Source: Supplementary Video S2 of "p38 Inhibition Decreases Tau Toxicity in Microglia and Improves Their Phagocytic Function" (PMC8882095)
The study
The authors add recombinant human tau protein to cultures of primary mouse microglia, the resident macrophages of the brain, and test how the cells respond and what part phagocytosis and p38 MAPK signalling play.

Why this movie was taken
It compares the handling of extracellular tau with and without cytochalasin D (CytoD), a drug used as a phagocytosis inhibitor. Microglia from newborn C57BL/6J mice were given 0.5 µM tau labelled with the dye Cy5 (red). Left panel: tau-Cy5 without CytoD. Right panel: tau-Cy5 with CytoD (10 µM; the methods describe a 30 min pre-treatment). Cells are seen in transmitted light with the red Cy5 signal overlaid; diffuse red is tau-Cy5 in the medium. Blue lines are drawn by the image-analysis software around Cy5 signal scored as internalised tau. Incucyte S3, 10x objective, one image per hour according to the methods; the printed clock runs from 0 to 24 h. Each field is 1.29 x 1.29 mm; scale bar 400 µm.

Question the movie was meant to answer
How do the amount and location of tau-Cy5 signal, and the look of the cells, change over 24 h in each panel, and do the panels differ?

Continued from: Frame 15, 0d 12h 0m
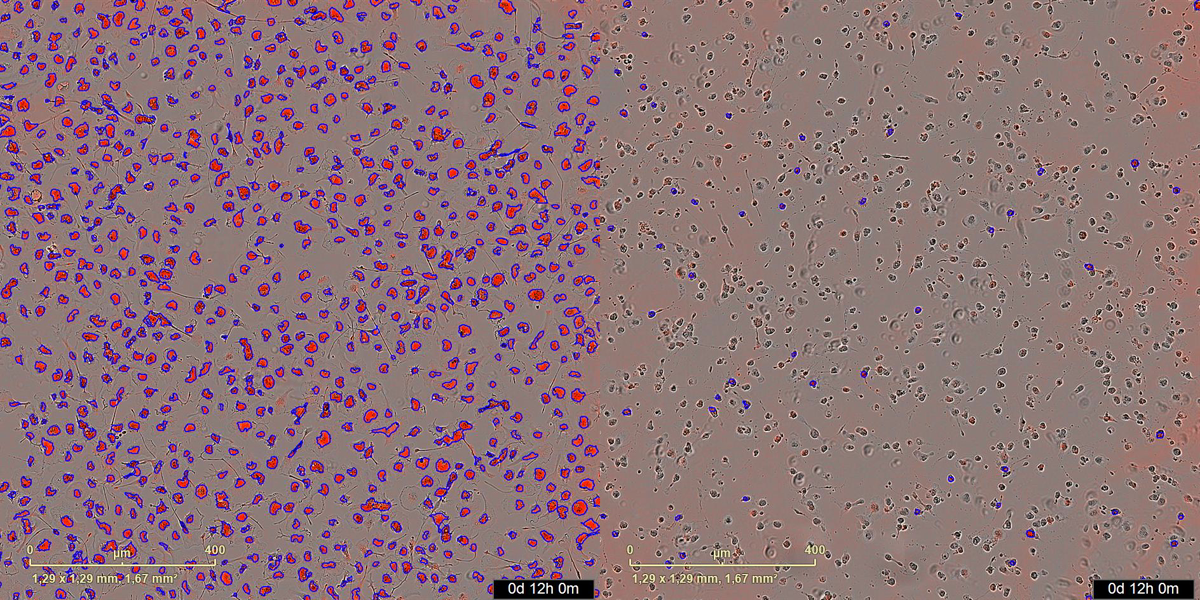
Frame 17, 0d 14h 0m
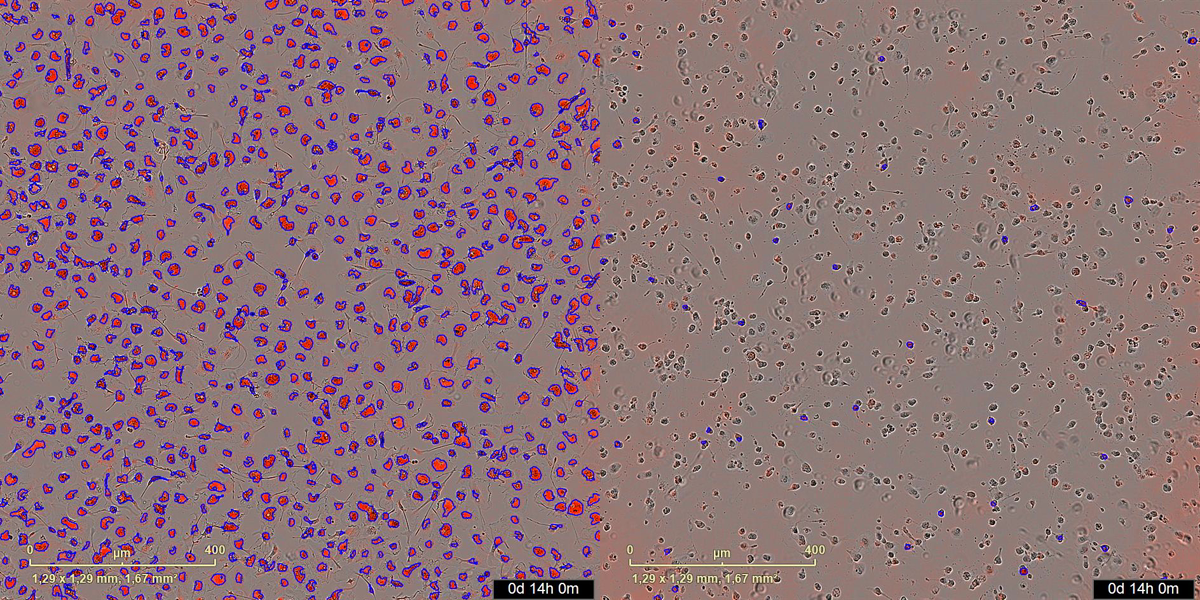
The untreated microglia keep their high tau-Cy5 load, with nearly every cell still strongly labelled after two more hours. Many send long, thin processes between neighbours, and faint lamellae surround many of the dye pockets. Loaded cells can therefore sustain spread and extended shapes, and retention or balanced uptake and release still fits.

In the CytoD-treated culture, the slow loss of scored signal continues: about forty cells are now scored, from just over fifty. Roughly half of the matched positive cells stay positive, and about twenty drop out against a dozen new crossings, some of them brief. Losses therefore still lead, but by less than before, so flicker of dim cells around threshold now makes up more of the turnover. Dye persists in the steadier cells, either bound or internalised. Most cells remain round and unscored despite nearby haze, and their preserved arrangement and stiff processes show no actin recovery.

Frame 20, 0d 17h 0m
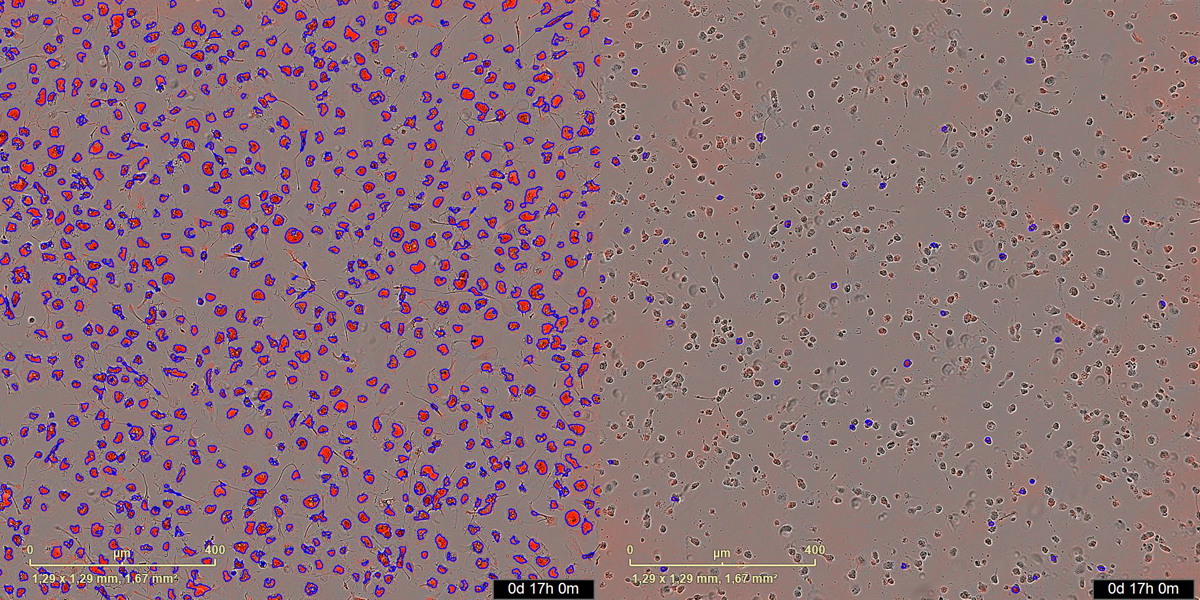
The untreated microglia keep a high tau-Cy5 load across these three hours, with nearly every cell still strongly labelled and no clear net gain. As at earlier times, the dye often forms crescents or kidney shapes around a dimmer zone, and a few large, rounded pockets show a small unlabelled centre. If that zone is the nucleus, the pattern fits retention in perinuclear endosomes and lysosomes better than an even surface coat, though large vacuoles are possible. Long processes continue to rearrange: one probable single cell changes from narrow to branched and is partly unscored at 17 hours despite faint dye, so thin cells still escape counting.

The CytoD-treated microglia stay round, and their decline has stopped: about forty-four cells are scored, from about forty. About two-thirds of matched positive cells keep their signal, and new crossings now outnumber dropouts about twenty to twelve. Cells that were never scored also begin to brighten slightly, so the shift is not confined to cells near threshold. One elongated dropout remains visibly labelled. Slow renewed entry or binding would fit, but so would a focus change. Fixed spacing still indicates blocked motility or poor viability.

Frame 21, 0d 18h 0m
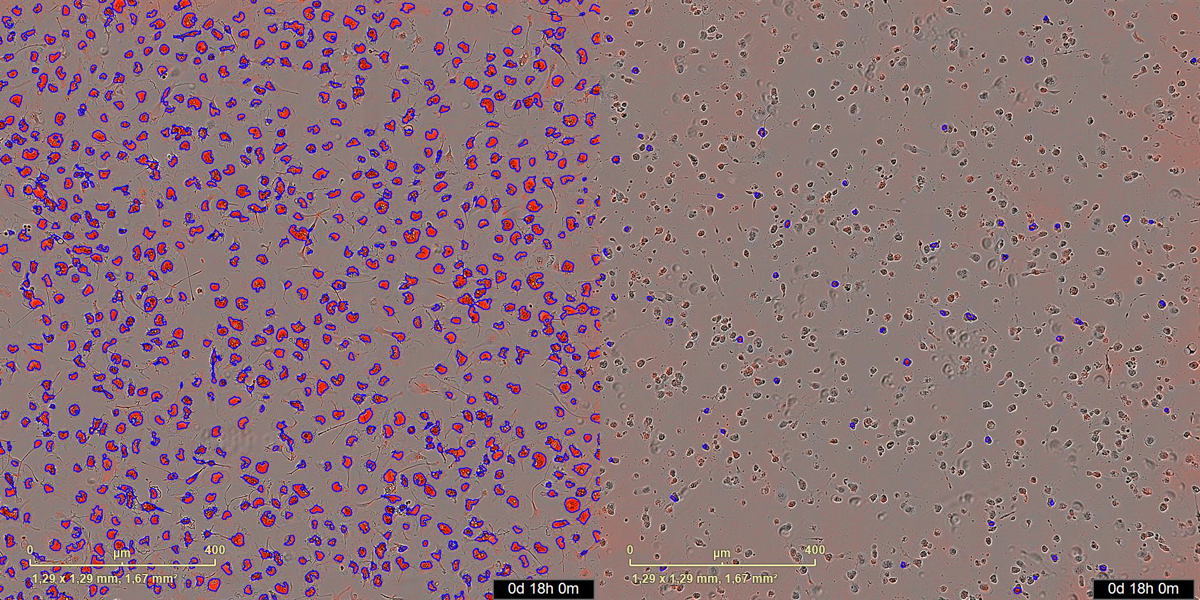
The untreated microglia keep their tau-Cy5 load but continue to reshape around it. Many large crescent-shaped pockets hold the same place, shape and strong signal across the hour, so dye is retained in perinuclear compartments while processes lengthen, curve and flare elsewhere. Where a narrow, partly scored cell lay at 17 hours, a fan-like spread cell now carries faint, unscored dye. If it is the same cell, its actin has pushed out a lamella within an hour, and the loss of its outline reflects thinning rather than export.

The CytoD-treated microglia gain scored cells, from about forty-four to the mid-fifties. About thirty stay positive, and new crossings outnumber dropouts by more than two to one. Never-scored cells brighten slightly as well, continuing the change seen by 17 hours, so threshold flicker alone does not explain the gain; slow entry or binding would. The elongated cell that was labelled but unscored at 17 hours appears to be scored again. The cells stay round and keep their spacing, with no sign of actin recovery.

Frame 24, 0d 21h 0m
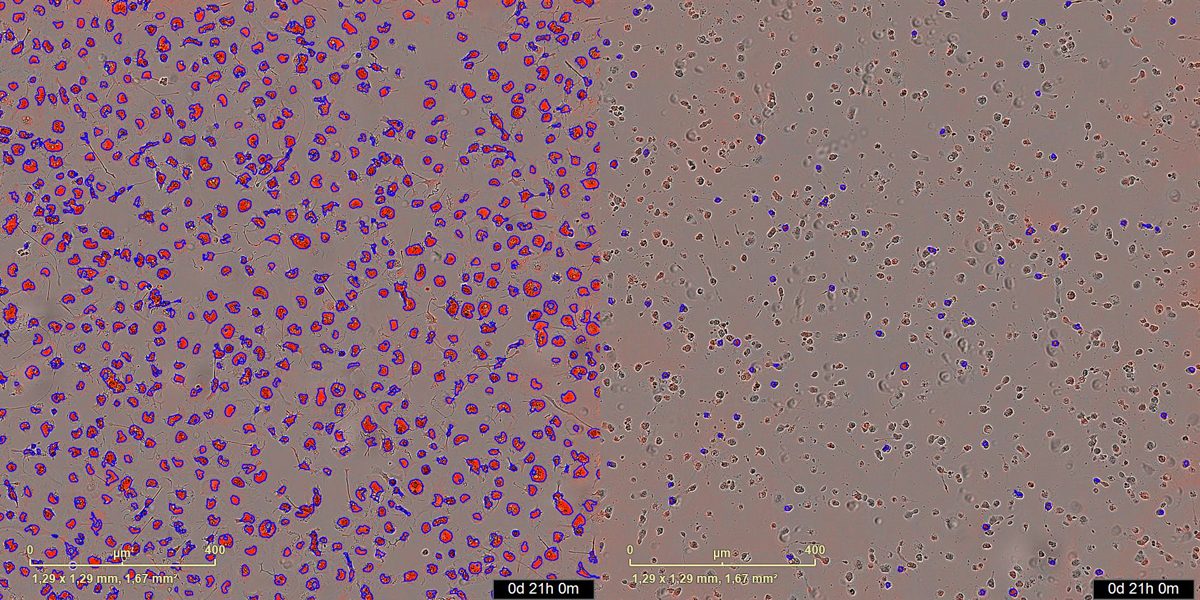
The untreated microglia keep their high tau-Cy5 load while its layout inside some large cells changes. At least three dye pockets that I could follow were crescent- or kidney-shaped at 18 hours and have become fuller, rounder and in places broader, with the gap in the crescent narrowing or closing around pale, granular spots. Dye-filled endosomes and lysosomes have probably spread around the nucleus, or fused and swollen. The pale spots could be vacuoles, and slow further loading is possible. Smaller neighbours stay narrow or branched and rearrange their processes, so this is not a culture-wide change.

The CytoD-treated microglia gain scored cells steadily, from the mid-fifties to about eighty. In the shared area about forty stay positive, about thirty newly cross threshold and only six drop out. Cells that become scored brighten gradually over hours, and never-scored cells brighten too. This is sustained late entry or binding rather than flicker, unless a slow focus change mimics it. Many bodies also look shrunken, ragged or pale, so dye sticking to or entering damaged cells is possible. Fixed spacing shows no actin recovery.

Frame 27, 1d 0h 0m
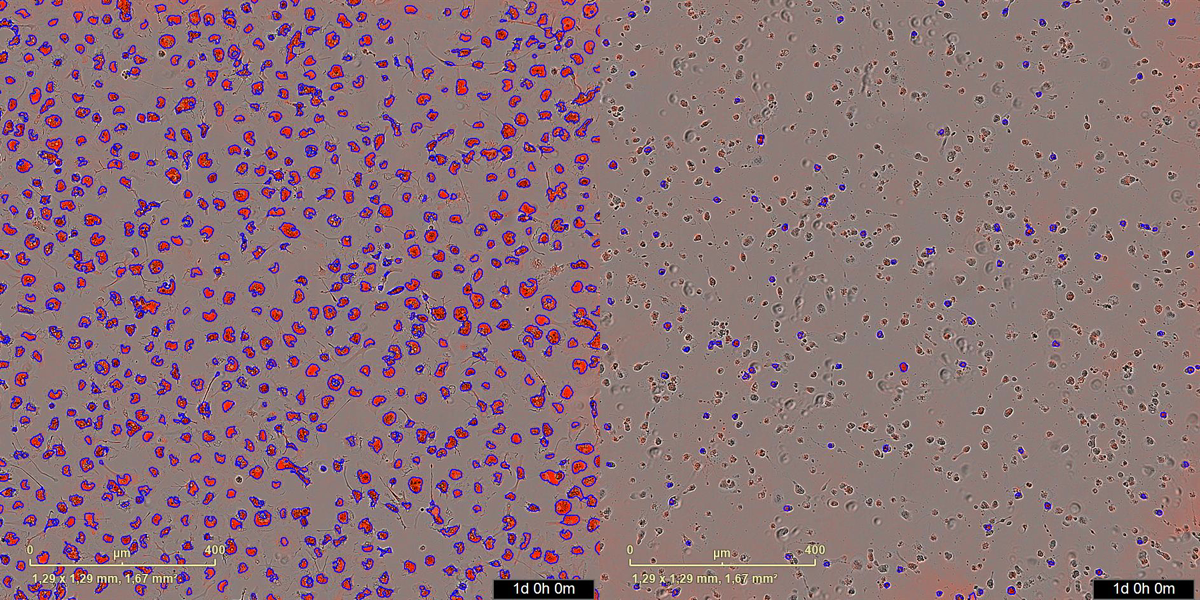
The untreated microglia finish the day still heavily loaded with tau-Cy5, now redistributing it rather than visibly gaining or losing it. One large, granular dye pocket that had closed into a nearly complete ring at 21 hours appears to have an open notch again by 23 hours and to keep it at 24. The filling-in I described earlier is therefore probably reversible in this cell, which favours movement of endosomes and lysosomes over permanent swelling. Faint lamellae and rearranging processes show that many loaded cells remain attached and active, but pale, vacuole-like spots fill some pockets. Damage is possible: in a companion movie of the same study, spots marking cytotoxicity become numerous in tau-treated microglia by 24 hours. Nothing here reports cell death or digestion of tau.

The CytoD-treated microglia stay in place and largely round, and their scored number edges up from about eighty to the low nineties, roughly an eighth of the cells. About sixty matched cells stay positive, and new crossings outnumber dropouts about two to one. The late gain therefore continues, while many unscored bodies look shrunken or ragged. Over 24 hours, rapid, heavy accumulation depended strongly on a CytoD-sensitive process. This fits actin-dependent uptake, including phagocytosis or macropinocytosis, but the movie cannot separate those routes, surface binding, or drug effects on cell health.

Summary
Microglia capture extracellular protein with actin-driven membrane and by endocytosis, then carry it to endosomes and lysosomes. Untreated cells began spread or spindle-shaped, with three scored spots. By 37 minutes nearly four hundred spots were scored while many cells extended lamellae. Between 1 and 5 hours they loaded more heavily and gathered the dye centrally, probably as endosomes moved toward the nucleus; lamellae and processes persisted around these pockets. From about 6-8 hours tau-Cy5 held near a plateau while cells kept remodelling. Crescents around a dimmer zone, probably the nucleus, were visible by 4 hours, and large crescents and rings were common late. Retention, or uptake balanced by release, fits; digestion cannot be judged because Cy5 can outlast tau.

CytoD-treated cells, roughly 700 in view, were already rounded at time zero. They became faintly tinted within the first hour; about 38 were scored at 2 hours and 160 at 5. The count then fell to about 40 by 14 hours and recovered to the low nineties by 24. Matched cells show that both turns were largely directional changes in brightness, not just flicker. The imaged area shifted several times, once apparently to different cells between 5 and 6 hours, but the fall and recovery also appear among matched cells. Spacing barely changed, while bodies became paler and more ragged.

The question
Partly answered. The panels differ strongly: untreated cells accumulate tau-Cy5 within 37 minutes, load heavily by 5 hours and stay loaded, mostly in central pockets, at 9, 14 and 24 hours. CytoD-treated cells stay round, and only a scattered, mostly dim minority is scored: at most about a fifth, and about an eighth at 24 hours. The 0, 5 and 24 hour frames show the contrast best. Rapid accumulation is therefore CytoD-sensitive, but not completely. In human neurons, CytoD almost abolished entry of monomeric tau but barely affected aggregates (PMC5896171), so the form of tau may matter. The movie cannot identify phagocytosis specifically, separate surface-bound from internalised tau, or exclude poor viability under CytoD. Outlines mark the dye pocket rather than the cell, miss thin, dim cells and may hide loading at the plateau.

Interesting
First, untreated cells stay spread and mobile while packing tau centrally, yet may be harmed by it. In a companion movie of the same study, cytotoxicity spots rose from about a dozen to about 200 per field over 24 hours with tau, fell with vehicle, and reached only about 45 with tau plus CytoD, suggesting that uptake contributes to damage. CytoD without tau gave about 90, so the drug is not harmless. Imaging tau load and death in the same cells would test the link.

Second, tau-Cy5 settles into crescents and rings, and some crescents close and may reopen. I am confident of the pattern, but less so that it reflects mobile perinuclear lysosomes. Confocal imaging with LAMP1, a nuclear dye and a degradation-sensitive tau probe could show this.

Third, the CytoD culture gains dye, fades and gains again. The untreated culture does not share this course, so a common lamp or dye change is unlikely; release followed by renewed binding or entry, damaged cells taking up dye, and a focus or haze change in that well all remain possible. Viability dyes, surface-signal quenching, 4 °C controls, dynamin inhibition and CytoD washout would separate these.

